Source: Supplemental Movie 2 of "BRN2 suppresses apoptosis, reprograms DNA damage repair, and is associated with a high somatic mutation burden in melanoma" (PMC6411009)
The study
The authors ask whether BRN2 (POU3F2), a tissue-restricted POU domain transcription factor expressed in melanoma, has any part in how cells respond to DNA damage. One approach is to damage DNA in living cells with a laser and film fluorescently tagged proteins.

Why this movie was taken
It is the drug-treated partner of a DMSO control movie. Human U-2 OS osteosarcoma cells, which have no endogenous BRN2, were transiently transfected with wild-type GFP-BRN2 and given the PARP inhibitor olaparib (10 µM) for 3 h before and during irradiation. A 750 nm multiphoton laser irradiates a stripe; its position is not marked in the frames. Right panel, green: GFP-BRN2. Left panel, blue: the same field, probably the DNA dye Hoechst 33342 (channel not labelled). Confocal, 63x objective, one image every 10 s; the printed clock runs from -00:30 to 07:00 min, with irradiation at about 00:00. No scale bar.

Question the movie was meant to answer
With PARP inhibited, does the distribution of GFP-BRN2 change after laser irradiation, and if so where and when?

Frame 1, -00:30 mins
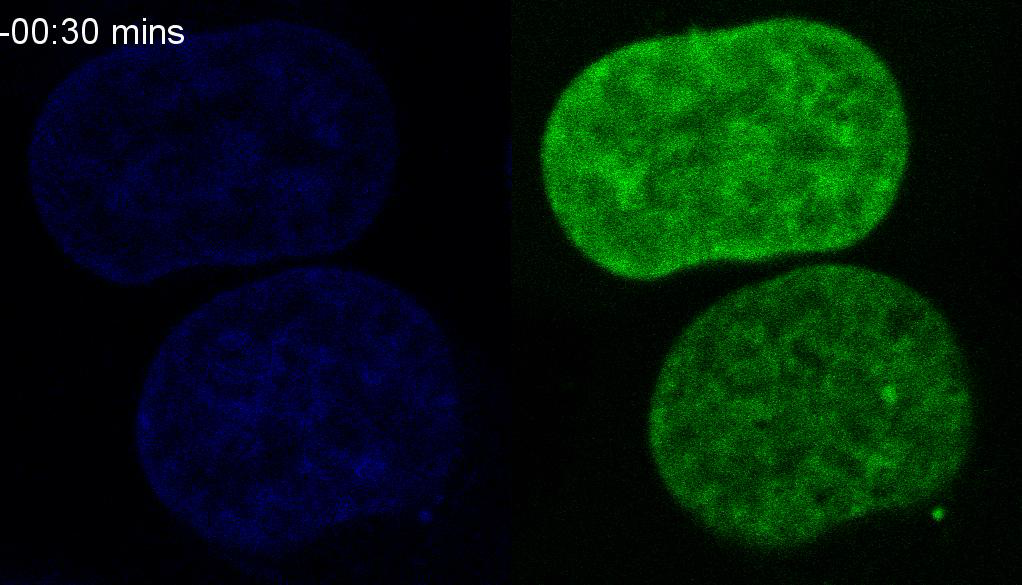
Two neighbouring U-2 OS nuclei hold GFP-BRN2, a POU-domain transcription factor that normally works by binding DNA in chromatin. These cells have no BRN2 of their own, so all of it comes from the transfected plasmid. The upper nucleus holds more than the lower, as expected from uneven plasmid uptake and expression.

The laser will break DNA along a stripe. In other work, PARP1 binds such breaks within seconds and builds poly(ADP-ribose) chains, which loosen chromatin and recruit many repair proteins. Olaparib blocks that synthesis and tends to hold PARP1 on the DNA. The test is therefore whether BRN2 can still redistribute at the damage when PARP activity is inhibited.

Thirty seconds before irradiation, BRN2 is nuclear, with almost no signal in the surrounding cytoplasm. It is spread through the nucleoplasm in a mottled pattern that partly resembles the faint, probable DNA stain, consistent with some chromatin association; the darker patches may include nucleoli. Neither nucleus has a stripe of enrichment or depletion, so this is the baseline. The lower nucleus has one small bright focus, and another spot lies just outside it with a faint DNA-channel counterpart, possibly a micronucleus or an autofluorescent body. Both precede the laser, so neither is a response to it.

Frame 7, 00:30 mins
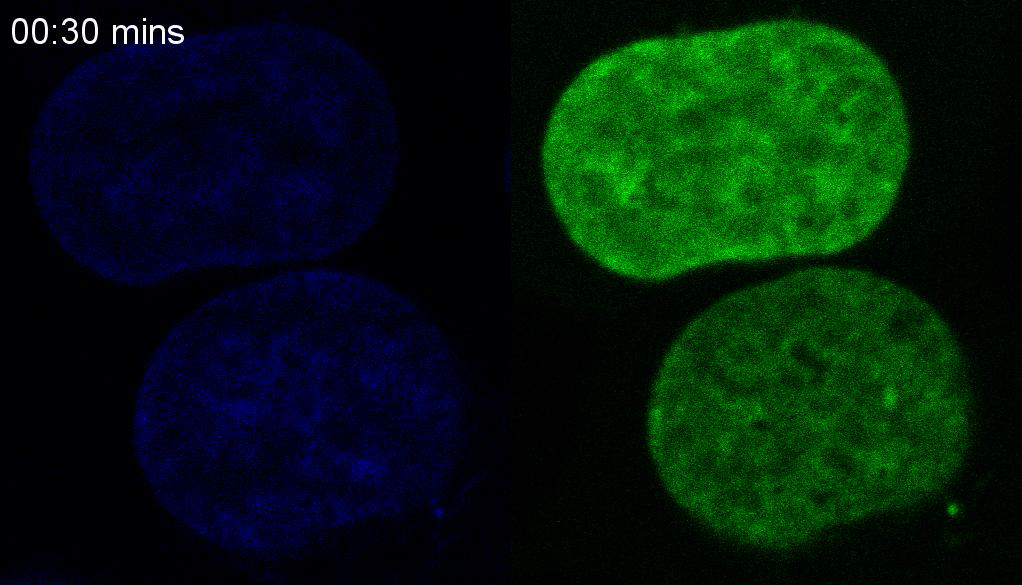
The laser has now marked both nuclei, but BRN2 has not yet clearly responded. Between 00:00 and 00:10 the probable DNA dye loses about 20% of its signal along parallel straight tracks: one across the middle of the upper nucleus, and two in the lower nucleus, near the margin facing its neighbour and near the opposite margin. The loss is immediate and then steady, so it is probably mainly dye bleaching. It shows where the laser acted, though not how many breaks it made.

Along these tracks GFP-BRN2 differs by no more than about 3% from its earlier level, within the variation of the mottling. In the DMSO partner movie, dye loss is similar or greater, and BRN2 has already gained 20–30% by this time. Olaparib is therefore probably preventing the fast response. In other work on these cells, a DNA-binding zinc-finger protein also reaches multiphoton tracks rapidly and is impaired by olaparib (PMC8589989).

The bright focus in the lower nucleus persists. The spot outside it moves slightly away, mostly before the laser, with its DNA-channel counterpart, so it is probably a separate mobile body.

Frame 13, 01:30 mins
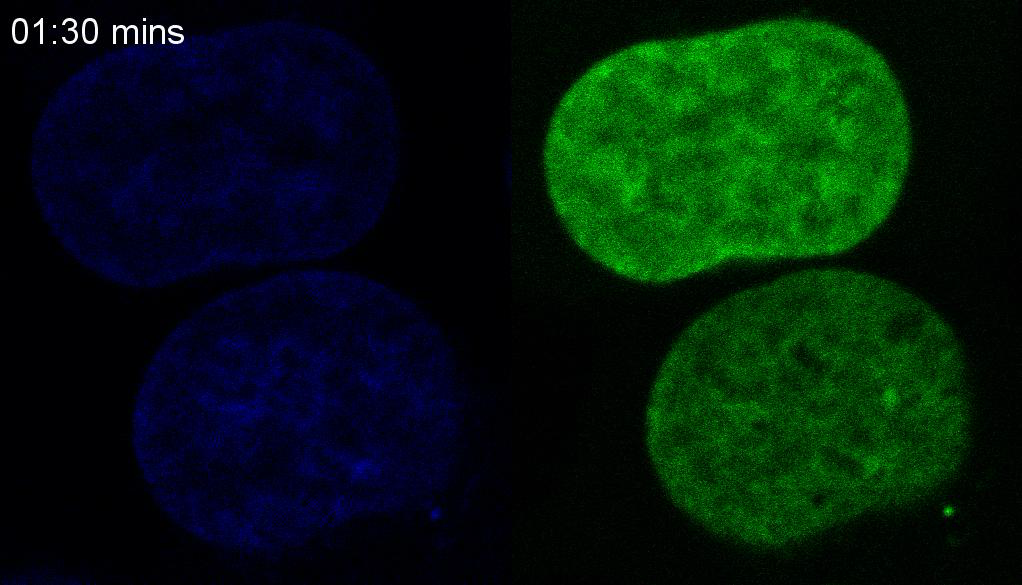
BRN2 begins to gather weakly along one laser track. In the lower nucleus, along the track nearer its neighbour, GFP-BRN2 rises gradually to about 9% above its pre-laser level by 01:30. This only just exceeds the mottling in single images, but it runs along most of the straight track where the dye was lost. The other track in that nucleus shows no gain, and the track across the upper nucleus none that stands out.

This is a slowed, small response. By the same time in the DMSO partner movie, BRN2 has gained 33–42%. Olaparib probably leaves some route to the damage, such as residual PARP activity, slight chromatin opening or direct binding to damaged DNA, while removing the fast one. The three tracks lost similar amounts of dye, so dye loss alone does not predict where BRN2 gathers.

The small focus in the lower nucleus stays in place without gaining BRN2. The indentation of the upper nucleus facing its neighbour deepens by about a quarter in both channels, a change in nuclear shape or focal plane that nothing ties to the laser.

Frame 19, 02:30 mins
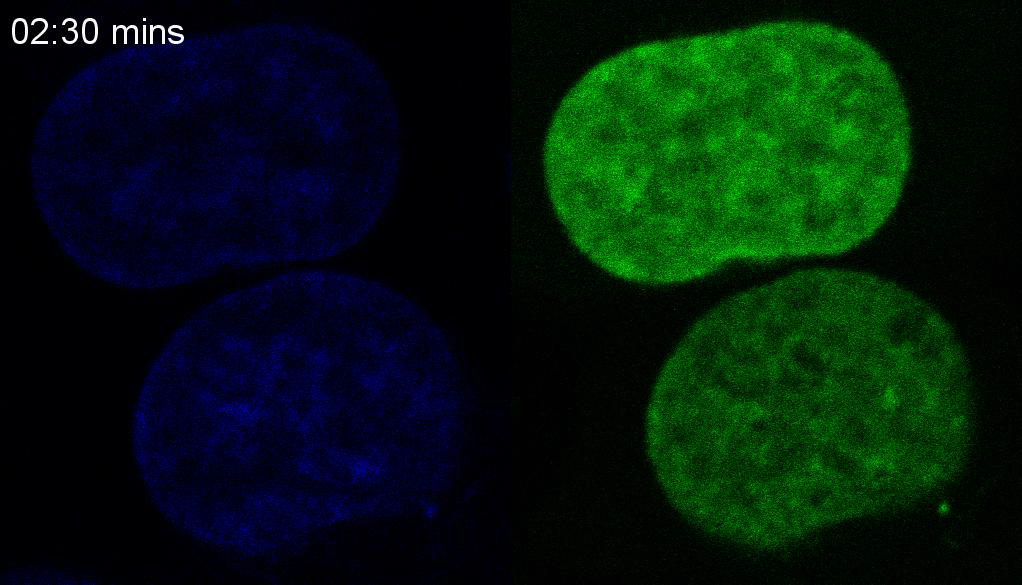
BRN2 keeps building up slowly on the lower nucleus's track nearer its neighbour, reaching about 14% above its pre-laser level by 2.5 min. The gain now extends along most of the track, from one side of the nucleus to the other, and lies on the line of dye loss, so it is much more likely recruitment than drifting chromatin texture. It remains faint beside the mottling. The second track in this nucleus still shows no gain, and the upper nucleus's track only a few per cent, within the variation elsewhere.

Over minutes rather than seconds, then, BRN2 can still reach a damage track when PARP is inhibited. In other work, PARP-driven chromatin opening exposes DNA to DNA-binding proteins (PMC8589989). Losing most of that opening would explain a slow, weak response, but this movie does not measure opening.

The focus in the lower nucleus looks somewhat smaller and fainter but stays in place, probably from a small change of focus. The upper nucleus remains more indented toward its neighbour than before the laser, in both channels.

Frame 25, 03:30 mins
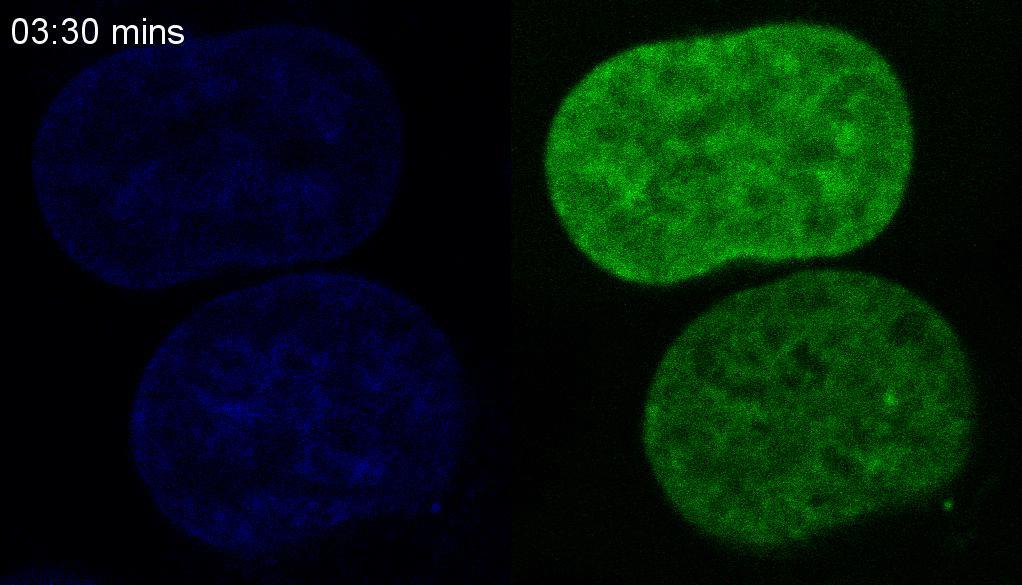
BRN2 approaches its highest level on the lower nucleus's track nearer its neighbour, about 19% above the pre-laser level by 3.5 min, and the rise is slowing. The response is therefore delayed and limited: in the DMSO partner movie BRN2 gains about 45–55% by this time. The other track in the lower nucleus still shows no gain.

In the upper nucleus, the gain along the track is about 3%, still within the variation of the mottling. A rounded BRN2 patch toward the end on the mobile spot's side looks brighter and more compact at the end of this minute. It lies beside the track, but patches there were equally bright before the laser, so it is more likely shifting chromatin or focus than local recruitment.

The focus in the lower nucleus is clear again, so its earlier dimming was a fluctuation rather than loss of BRN2. Its persistence away from the tracks also shows that BRN2 on the track is not simply being drawn from this body.

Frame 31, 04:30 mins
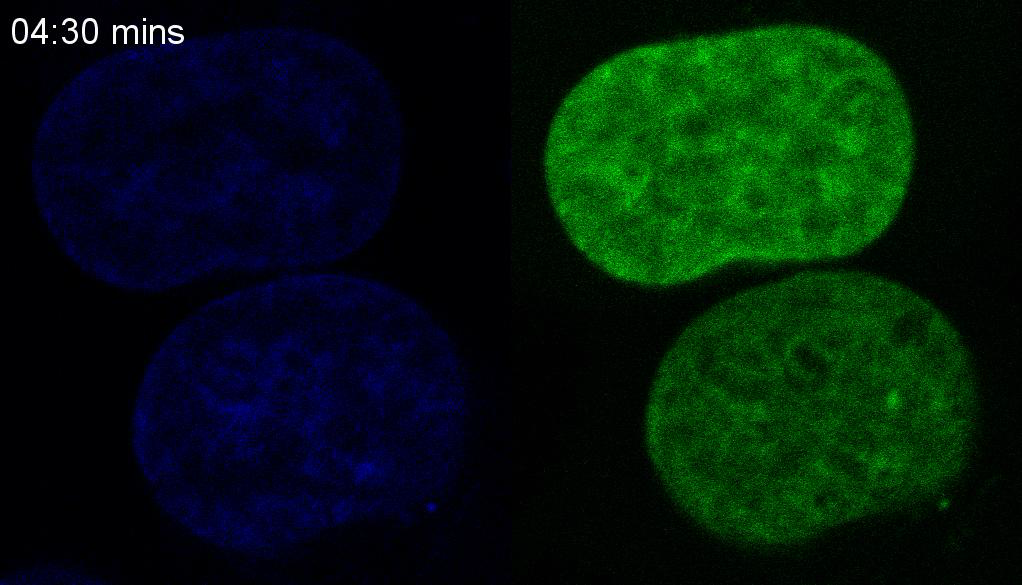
BRN2 levels off on the lower nucleus's responding track, at about 18–20% above its pre-laser level. A weaker gain, about 5%, now stands out along the track across the middle of the upper nucleus, where several brighter patches lie in a row on the line of dye loss. Two of the three tracks have therefore gained BRN2 under olaparib, with different timing and strength. The third still has not. The upper-nucleus gain is small enough that chromatin shifts may contribute.

The compact patch in the upper nucleus has softened, consistent with chromatin motion or focus. A BRN2-poor patch in the lower nucleus gains a clearer, brighter rim, and a small ringed hollow is visible in the upper nucleus. These rounded features are probably nucleoli or other compartments that exclude BRN2, bordered by chromatin that holds it, as the optical section shifts.

The lower nucleus and the mobile spot come slightly closer together, which again shows that they move independently.

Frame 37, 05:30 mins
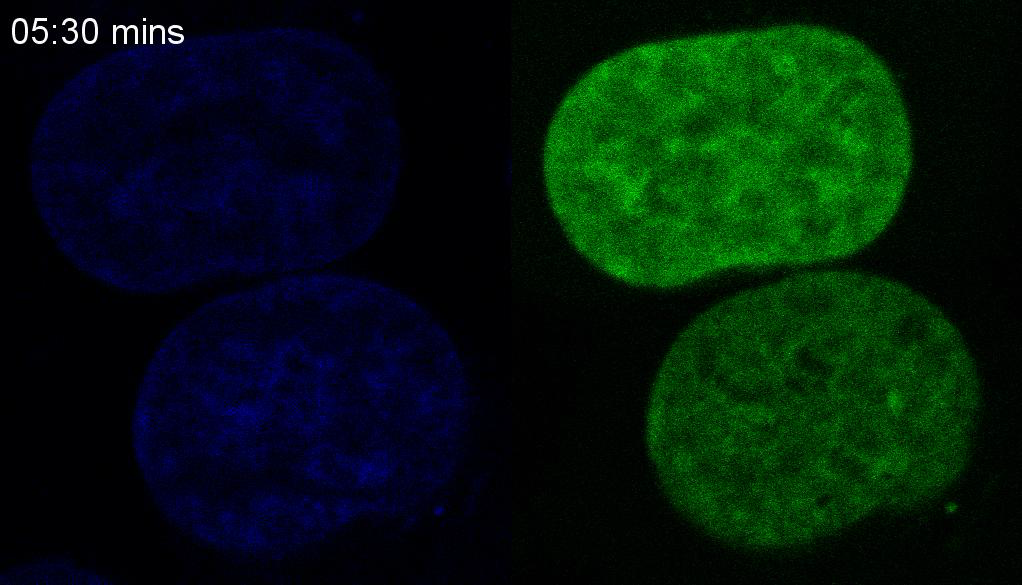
BRN2 holds its weak accumulation rather than building it further. At 5.5 min it is about 17% above its pre-laser level on the lower nucleus's responding track and 6–7% on the upper nucleus's track, while the second track in the lower nucleus remains without a gain. The lasting dye-poor lines continue to mark the three tracks. In the DMSO partner movie, BRN2 also reaches a plateau, but at more than twice this gain, so olaparib mainly lowers and slows the response in these cells.

The lower nucleus no longer shows the bright BRN2 rim around its hollow, and the ringed hollow in the upper nucleus has blurred. BRN2 did not accumulate stably at these borders, in contrast to the tracks, so the rims probably reflected which chromatin was in focus.

The focus in the lower nucleus becomes fainter but stays in place, as before. The spot outside moves away again in both channels, and the indentation of the upper nucleus facing its neighbour becomes shallower.

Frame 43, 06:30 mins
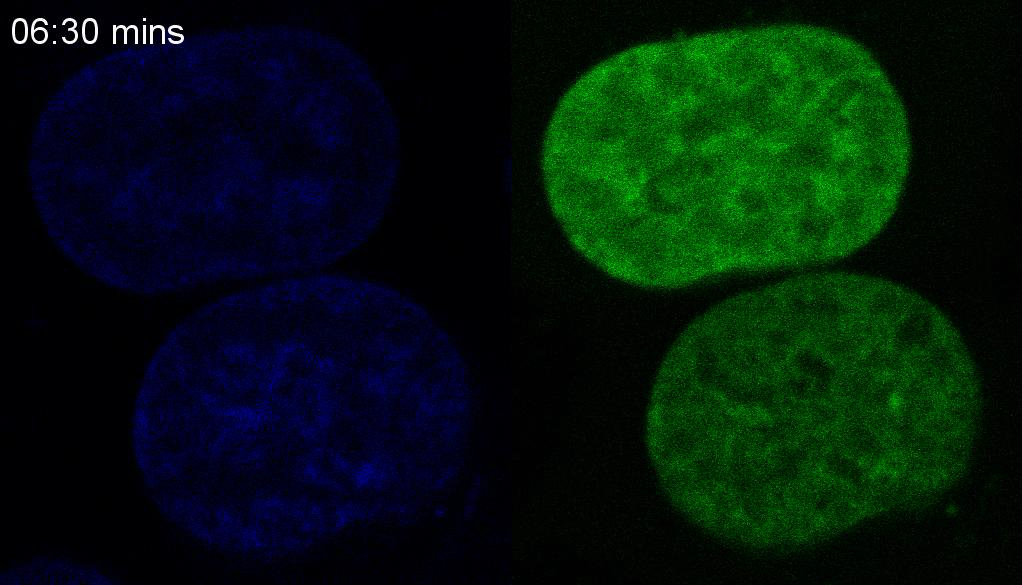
BRN2 stays modestly enriched on two laser tracks at 6.5 min, about 16% on the lower nucleus's track nearer its neighbour and 7% across the upper nucleus. It does not disperse rapidly once it has arrived. The second track in the lower nucleus still shows no gain. Mottling elsewhere has also drifted from its starting pattern, so small changes in level are now harder to trust than the position of the lines.

In the upper nucleus, a curved BRN2-poor border sharpens beside a long-standing brighter patch, and short oblique streaks persist near the rounded end on the side of the mobile spot. The streaks run at an angle to the laser track and stay local, so they are probably chromatin texture or a fold in the nuclear envelope rather than damage.

The focus in the lower nucleus stays in place. The spot outside, whose GFP-channel signal has been falling for several minutes, now dims in the DNA channel too, most likely by leaving the focal plane. The upper nucleus's indentation is now shallower than before the laser.

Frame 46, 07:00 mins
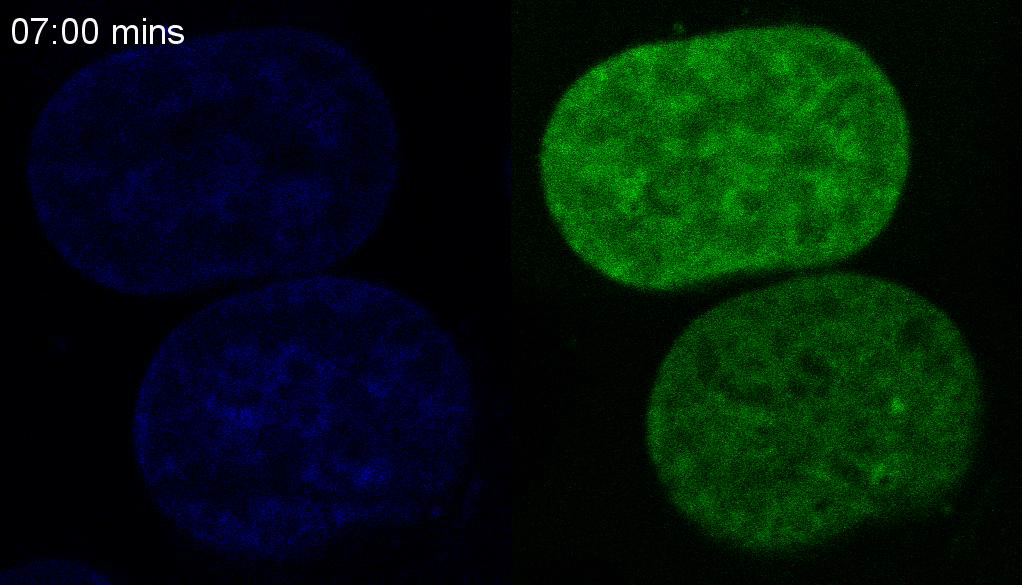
BRN2 ends the recording with a weak residual response to the laser. It remains about 15% above its pre-laser level on one track of the lower nucleus and about 7% along the upper nucleus's track, while the lower nucleus's second track shows no gain. The lines are hard to see in any one image because the mottling is stronger, but they lie where the dye was lost. The curved border, ringed hollow and oblique streaks in the upper nucleus only fluctuate and are not aligned with the track.

In the lower nucleus, the old focus persists, and a small BRN2-rich patch with a dark centre is clear nearby. It overlaps a patch of bright DNA signal present throughout, so it probably marks dense chromatin around a small BRN2-excluding compartment. The spot outside fades further.

In the DMSO partner movie, BRN2 forms a strong line within 30 s and still exceeds its starting level by about 35–45% at 7 min. Olaparib therefore appears to slow and reduce BRN2 recruitment rather than abolish it. With only two nuclei per movie, poly(ADP-ribose) binding and chromatin opening cannot be separated as the reason.

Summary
BRN2 is a DNA-binding transcription factor, and here it comes only from the transfected plasmid, so the two nuclei carry different amounts. Before irradiation (-00:30) it fills the nucleoplasm in a mottled pattern that partly follows the probable DNA stain, and is weak in patches that may include nucleoli. In other work, PARP1 at breaks builds poly(ADP-ribose), which opens chromatin and helps DNA-binding proteins reach damage (PMC8589989); olaparib blocks that synthesis.

Between 00:00 and 00:10 the laser leaves three straight tracks where the DNA dye drops by about 20%, one across the upper nucleus and two across the lower. BRN2 shows no clear gain on them at 00:30. It then rises slowly on the lower nucleus's track nearer its neighbour, to about 9% at 01:30 and 18–20% by 03:30–04:30, and to 5–7% along the upper nucleus's track from about 04:30. The third track gains none. Total GFP falls about 16% in both nuclei, probably by bleaching from imaging. Rims, hollows and patches that come and go probably reflect chromatin motion and focus.

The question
Yes, but weakly and late: with PARP inhibited, GFP-BRN2 gathers faintly on two of three laser tracks, with no depletion along any track by 04:30. The lower nucleus's gain exceeds mottling variation from about 01:10–01:30 (compare -00:30 with 03:30); the upper nucleus's is smaller and emerges by 04:30. Neither is obvious in a single frame, so by eye the movie looks like no recruitment. In the DMSO partner movie, with similar or greater dye loss, BRN2 gains 20–30% by 00:30 and about 50% by 04:00. This fits a strong but incomplete dependence on PARP activity. The limits are two nuclei per movie, no marker of DNA breaks, and no way here to tell poly(ADP-ribose) binding from chromatin opening.

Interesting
1. The lower nucleus's two tracks lose similar amounts of dye, yet only the one nearer its neighbour gains BRN2. Local chromatin, local dose or focal depth could explain it. I am fairly confident of the difference, unsure of the cause. A break marker such as γH2AX on the same nucleus, and more nuclei, would help.

2. The margin of the upper nucleus facing its neighbour is concave at -00:30, becomes nearly half as deep again by 02:30–04:30, then flattens below its starting depth by 07:00. Cytoskeletal load or cell movement may bend the nuclear envelope, though focal drift is possible. I am fairly sure of the outline change, unsure why. Z-stacks with lamin and actin labels, with and without laser, would test it.

3. A third nucleus at the field edge is already faint in the DNA channel at -00:30 and grows clearer through 06:30, without detectable BRN2. It is probably an untransfected cell coming into view, which supports the DNA-stain reading and argues against strong bleed-through from GFP. A wider field and an untransfected control would check it.

